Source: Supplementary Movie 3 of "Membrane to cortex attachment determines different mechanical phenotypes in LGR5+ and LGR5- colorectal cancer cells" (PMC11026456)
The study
The authors use organoids grown from human colorectal tumours to compare the mechanical properties of cells that express the cancer stem cell marker LGR5 (LGR5+) and cells that do not (LGR5-).

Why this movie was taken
It is the second of two representative examples of single cells squeezed in a dynamic cell confiner. Organoids were dissociated, and sorted LGR5+ and LGR5- cells were mixed 1:1 and held between two parallel surfaces coated with PLL-g-PEG so that cells do not adhere. The height set by the pillars is most likely 4.5 µm (not stated in the caption). LGR5+ cells are red (TdTomato driven by the endogenous LGR5 promoter); LGR5- cells are unlabelled and seen only in the grey transmitted-light image. All nuclei are blue. Green is not explained in the caption; the methods describe a blue/green viability kit used to track nuclei and detect dead or dying cells. Single panel, one frame every 5 min, 0 to 100 min, clock printed. Scale bar 25 µm.

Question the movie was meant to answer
How do LGR5+ and LGR5- cells respond to confinement over time, and do the two populations differ?

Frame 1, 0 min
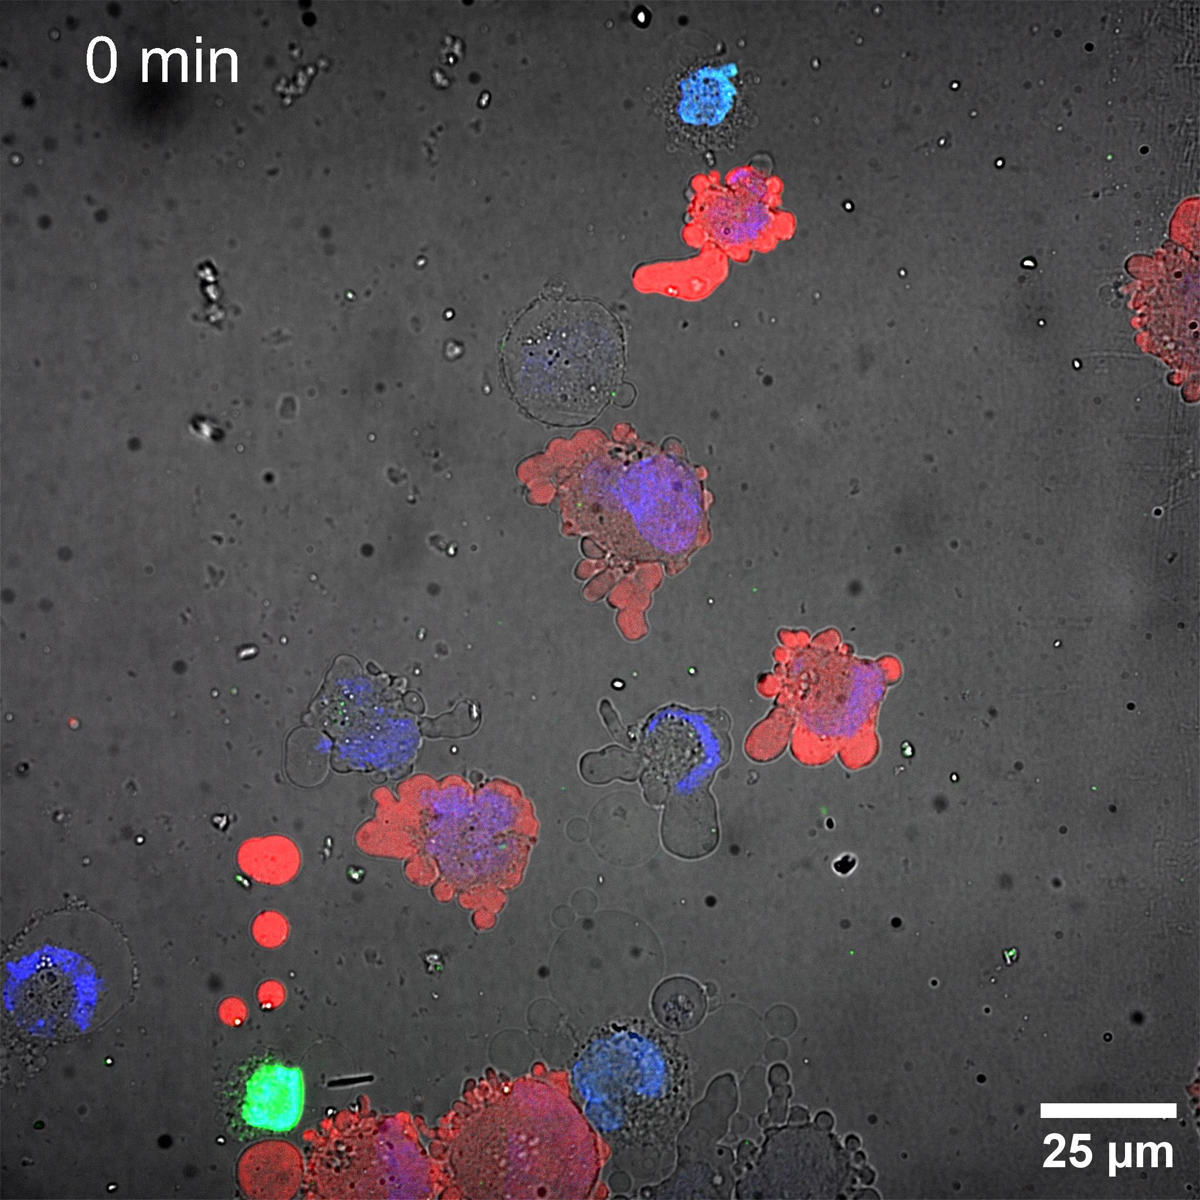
These are single colorectal tumour cells, stripped of neighbours and matrix and pressed between surfaces they cannot grip, so their shape depends on the actomyosin cortex, its attachment to the membrane, cytoplasmic pressure and the stiff nucleus. In zebrafish progenitors, strong confinement raises cortical myosin II and enlarges blebs (PMC4328143); stretch of the nuclear envelope is one proposed trigger. Where a contractile cortex tears or releases the membrane, cytosol pushes out a bleb, which is thought to retract once a new cortex assembles beneath it (PMC4632591). The experiment asks whether LGR5+ and LGR5- cells differ in this response and in surviving it.

The cells are already responding at clock zero, so this is not a resting baseline. LGR5+ cells are ringed by many blebs filled with TdTomato, while nucleus and granular organelles stay in the cell body. LGR5- cells vary: one carries a few large, clear blebs beside a crescent-shaped nucleus, another is round and nearly smooth, and at least two pale cells near the bottom, with only faint nuclear stain, bleb vigorously. TdTomato-filled bodies without nuclei are probably shed blebs or cell fragments. One cell's nucleus stains strongly with the presumed dead-cell dye and two others more weakly, suggesting lost membrane integrity, and the empty outlines without nuclei are probably remnants of burst cells or detached blebs. Both populations bleb, so their dynamics and survival must separate them.

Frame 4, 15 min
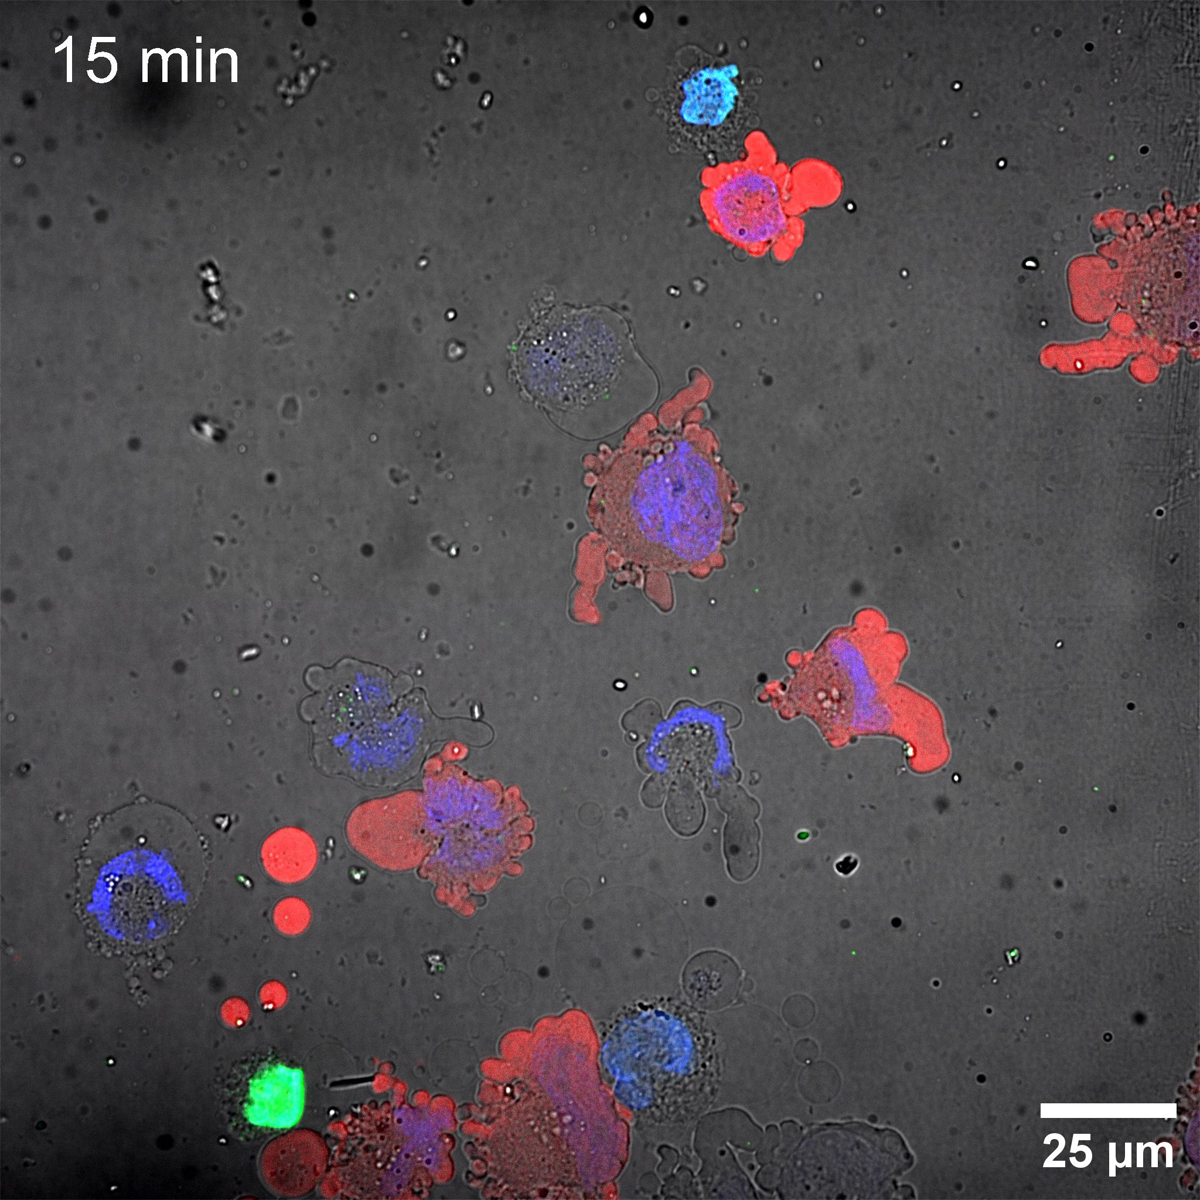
Both populations are actively remodelling their surfaces. In LGR5+ cells, blebs replace one another around the perimeter. The uppermost cell withdraws one large protrusion, then by 10 min sends a longer one from the other side while its body becomes compact and smoother. By 15 min a rounded bleb has replaced it. Pressurised cytosol is probably driven through a local weak point, then recovered as a new contractile cortex forms. Another LGR5+ nucleus narrows into a band at the base of a large bleb, so it deforms but does not follow the cytosol out.

The LGR5- cell with clear blebs also turns them over, as do the pale cells near the bottom, while the initially smooth one now lifts a broad membrane sheet off its granular body, probably cortex detachment, although early swelling is possible. A many-blebbed LGR5- cell with a lobed nucleus holds a small nuclear knob at the base of its blebs, so its nucleus too is drawn toward an outlet. Another LGR5- cell, also with a curved nucleus, travels about 25 µm toward the anucleate bodies, clear side leading and small blebs trailing, reminiscent of adhesion-free bleb migration; local flow remains possible. The anucleate TdTomato bodies stay round, consistent with inert fragments, and no further nucleus becomes strongly dye-positive.

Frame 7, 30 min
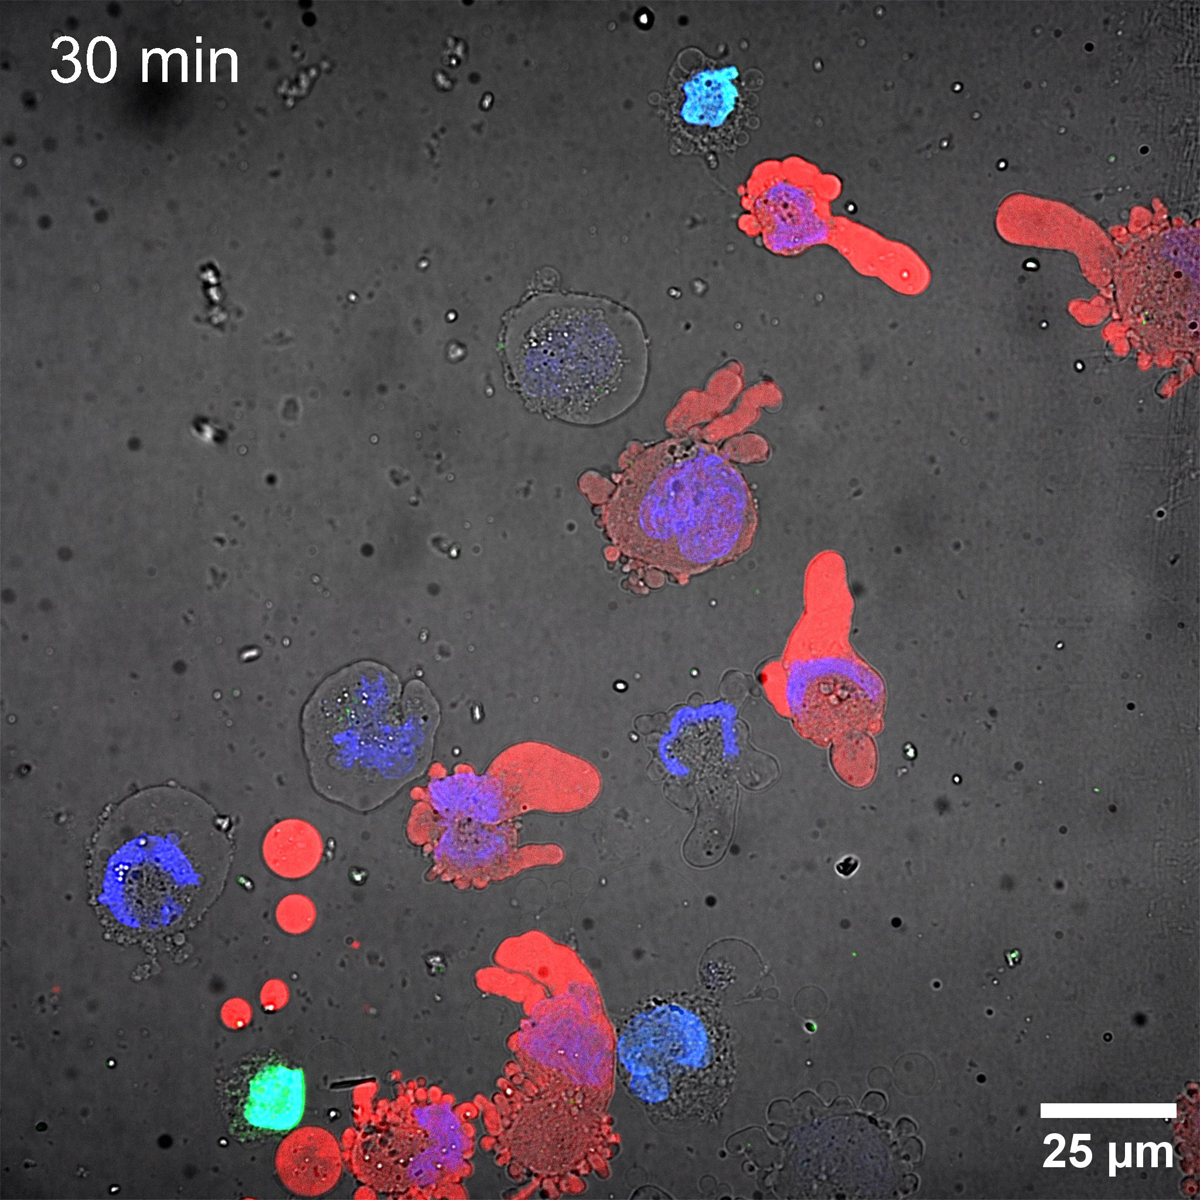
LGR5+ cells now often channel cytosol into one dominant protrusion rather than many small blebs, and can quickly reverse its direction. The one with the band-shaped nucleus extends an arm about 35 µm long by 25 min while the rest of its surface smooths. Five minutes later only a short bleb remains there, and another arm has emerged opposite. A bleb probably relieves pressure elsewhere until a new cortex contracts behind it. The granules and curved nucleus remain in the body, but in the lowest large LGR5+ cell the nucleus has shifted toward the protrusion's base, so it is not always held back.

LGR5- cells diverge. Two lose most of their blebs and become round, with a clear rim around granular contents, suggesting weak or detached cortex, or swelling. Two others, the crescent-nucleus cell and the larger pale cell near the bottom, still bleb vigorously, so LGR5 status alone does not predict activity. The earlier migrant advances only about 3 µm and halts by 25 min, weakening the case for sustained migration. No additional nucleus becomes strongly dye-positive.

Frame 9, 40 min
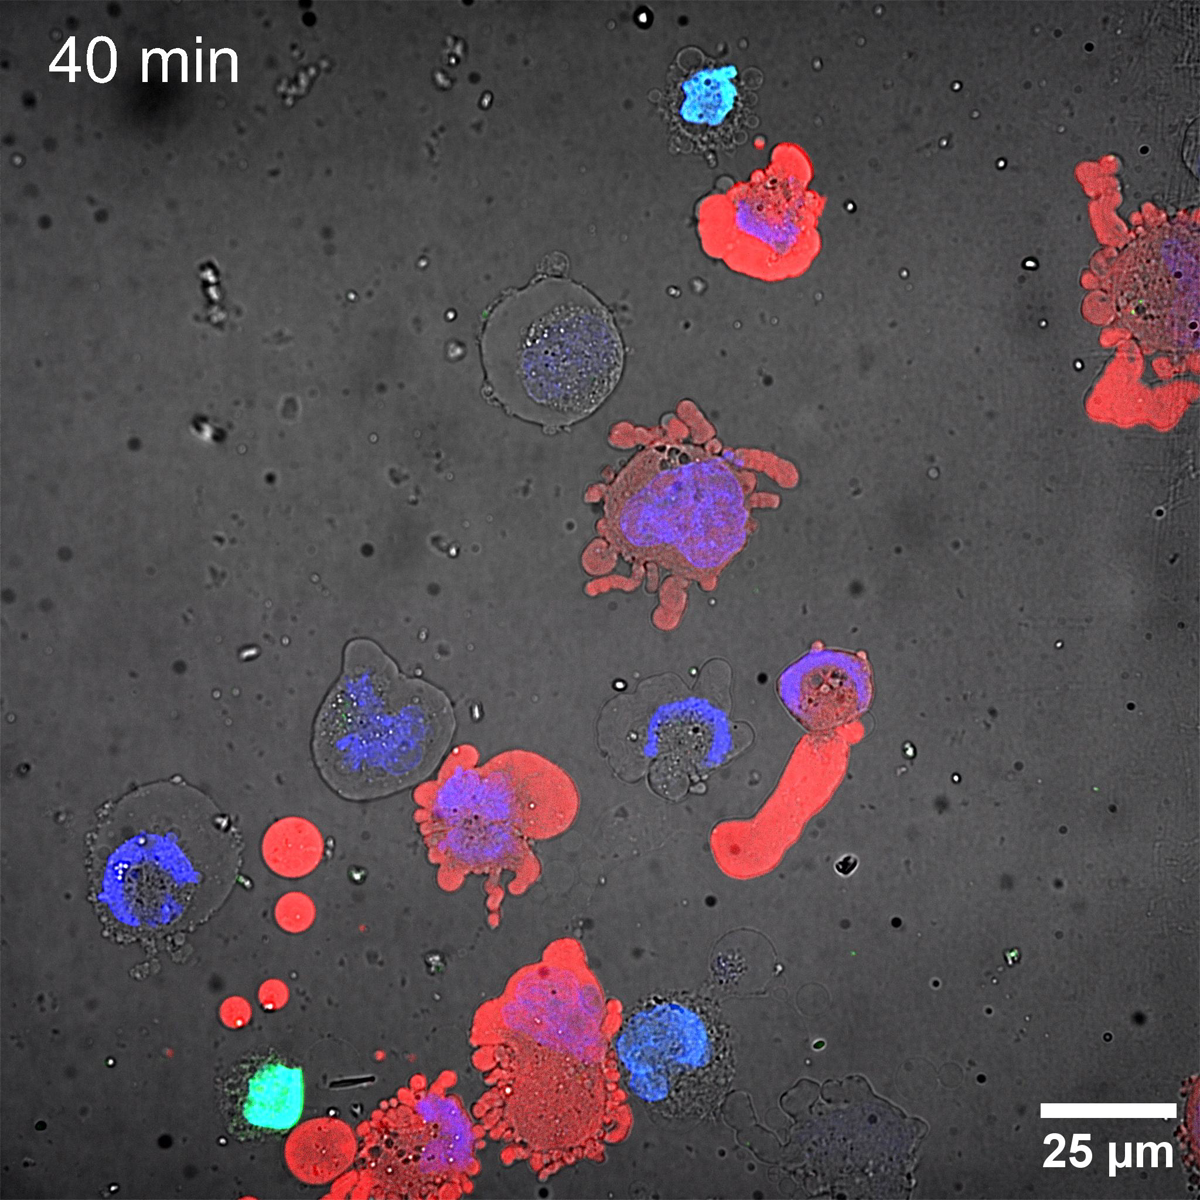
LGR5+ cells keep recycling cytosol between protrusions, suggesting that the site of cortical failure moves around the cell. The cell with the band-shaped nucleus replaces its arm with a broad sheet by 35 min, then sends out a roughly 35 µm arm from the opposite side by 40 min. Its nucleus stays curved around the granules and is now away from the arm, so nuclear position alone does not set where pressure is released. Two other LGR5+ cells retract arms and form broad lobes elsewhere, while the central one redistributes many finger-like blebs. Retraction and re-extension within 5-10 min imply a contractile cortex that probably rebuilds quickly.

One LGR5- cell that I described as having lost most blebs now pushes out a large clear bleb, so its quiet state was not permanent; the other remains round as its clear region shifts around the granular body. The crescent-nucleus LGR5- cell swaps its long bleb for broad lobes. The anucleate bodies stay inert, and no further nucleus becomes strongly dye-positive.

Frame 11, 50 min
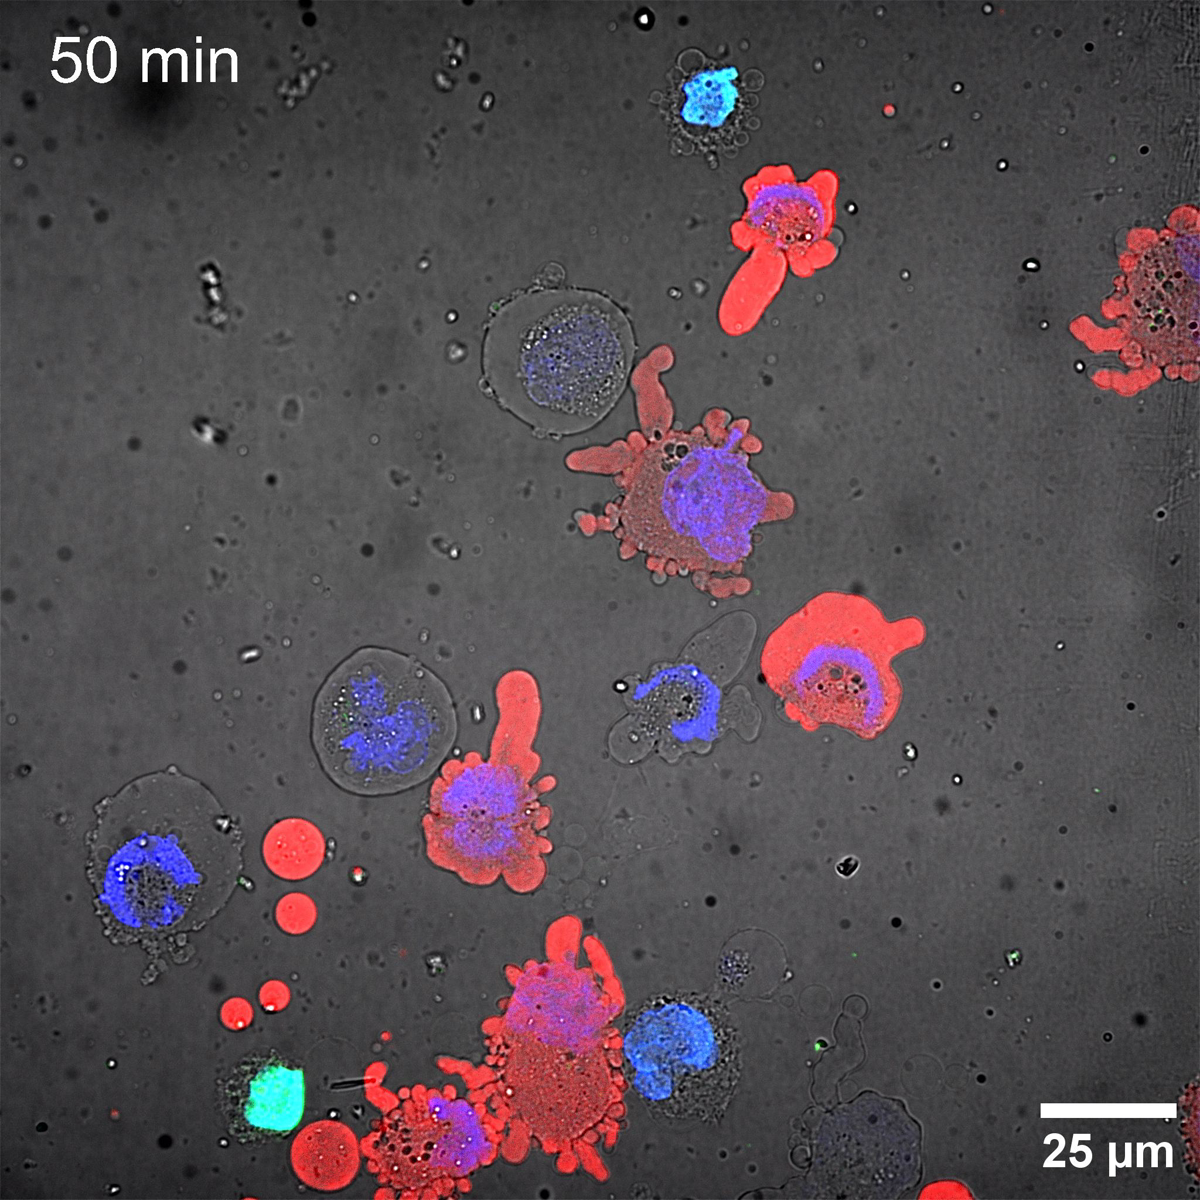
LGR5+ cells are still cycling cytosol between protrusions at 50 min, with no sign of tiring. The uppermost one gathers its broad lobes into a roughly 30 µm arm behind a narrow neck by 45 min. It then recovers much of that volume, and new blebs surround its body; its nucleus now sits opposite the arm. The neck is probably a constricting ring of intact cortex. The cell with the band-shaped nucleus swallows its whole arm within 5 min and inflates a sheet from the opposite, nuclear side, so the nucleus does not shield that cortex from detaching.

LGR5- cells can reverse too. The crescent-nucleus cell swaps a long clear bleb for one on the opposite side, and the cell with the single large bleb retracts it and rounds up. The larger pale cell near the bottom draws in its lobes and extends a slender protrusion, so its faint nuclear stain does not mark a spent cell. Two others stay mostly rounded. No further nucleus becomes strongly dye-positive.

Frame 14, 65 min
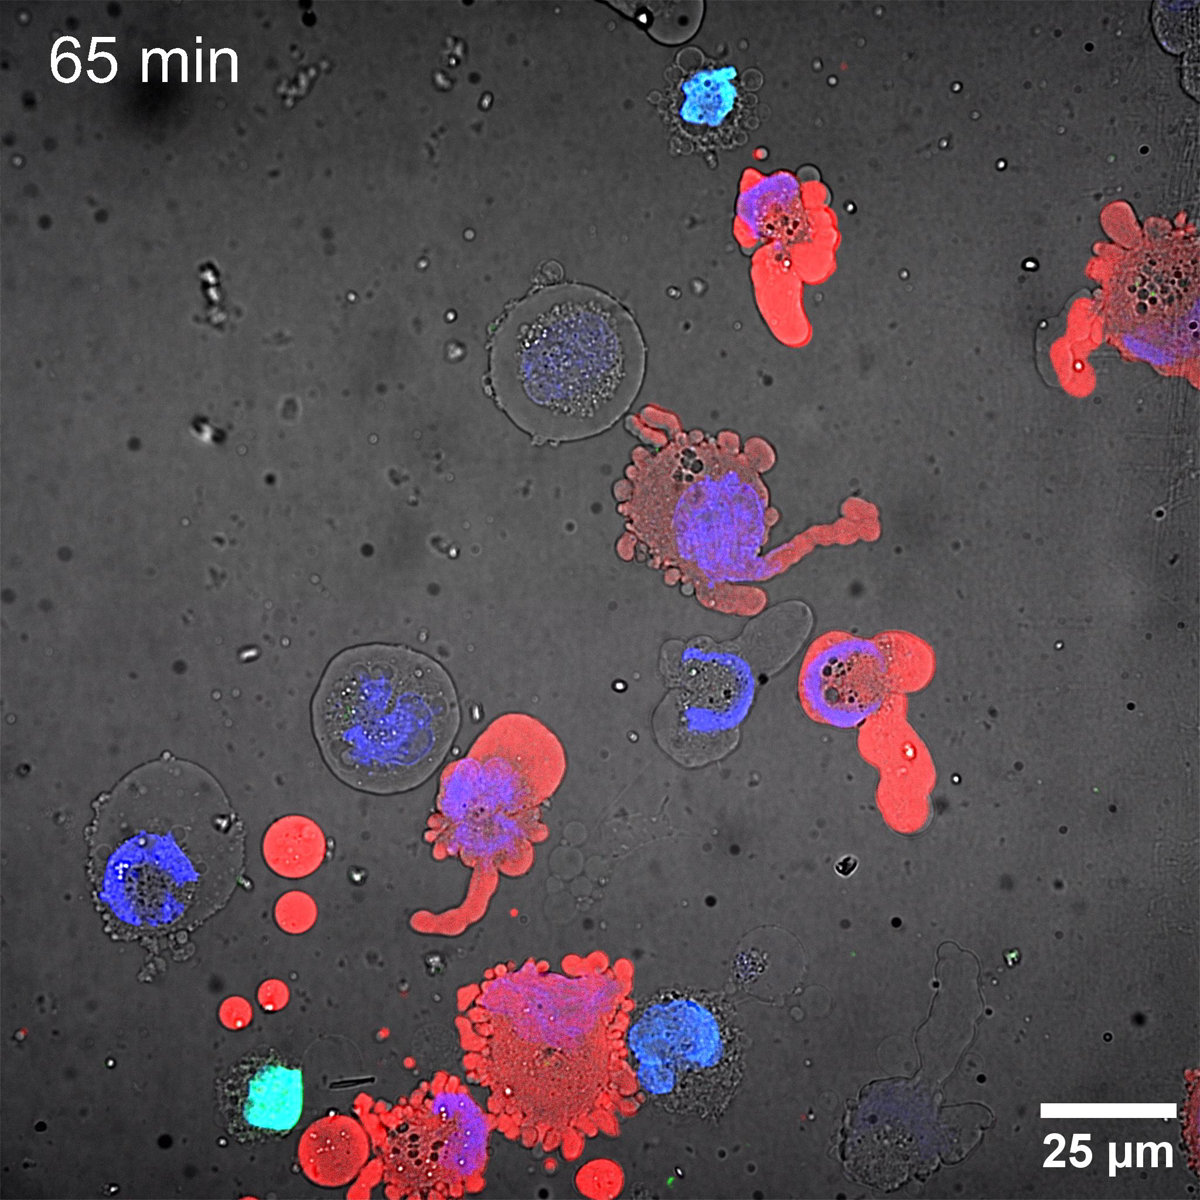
LGR5+ cells are still redirecting pressurised cytosol after an hour of squeezing, so any contractile response to confinement hasn't faded. The cell with the band-shaped nucleus points its arm in three different directions at 55, 60 and 65 min, while its nucleus curls into a nearly complete ring around the granules. In the central LGR5+ cell, the nucleus tapers into the base of a new slender arm by 65 min, having pointed a narrow projection elsewhere at 50 min. Outflow or cortical contraction probably draws it out locally, though most stays behind. The lowest large LGR5+ cell instead trades long arms for short blebs as its nucleus spreads into a wide band. Round clear vacuoles now crowd the granular region of the LGR5+ cell at the field edge, where almost none stood out before 35 min, perhaps membrane and fluid taken up as blebs retract.

The LGR5- cells remain split. The crescent-nucleus cell keeps swapping blebs, and the pale cell near the bottom sends out a long new protrusion. Three others make no protrusions, consistent with weak contractility or lost cortical attachment, yet show no strong dead-dye signal. The upper round one has slowly widened, from about 23 µm at the start to about 29 µm, so it is not static. No new nucleus becomes strongly dye-positive.

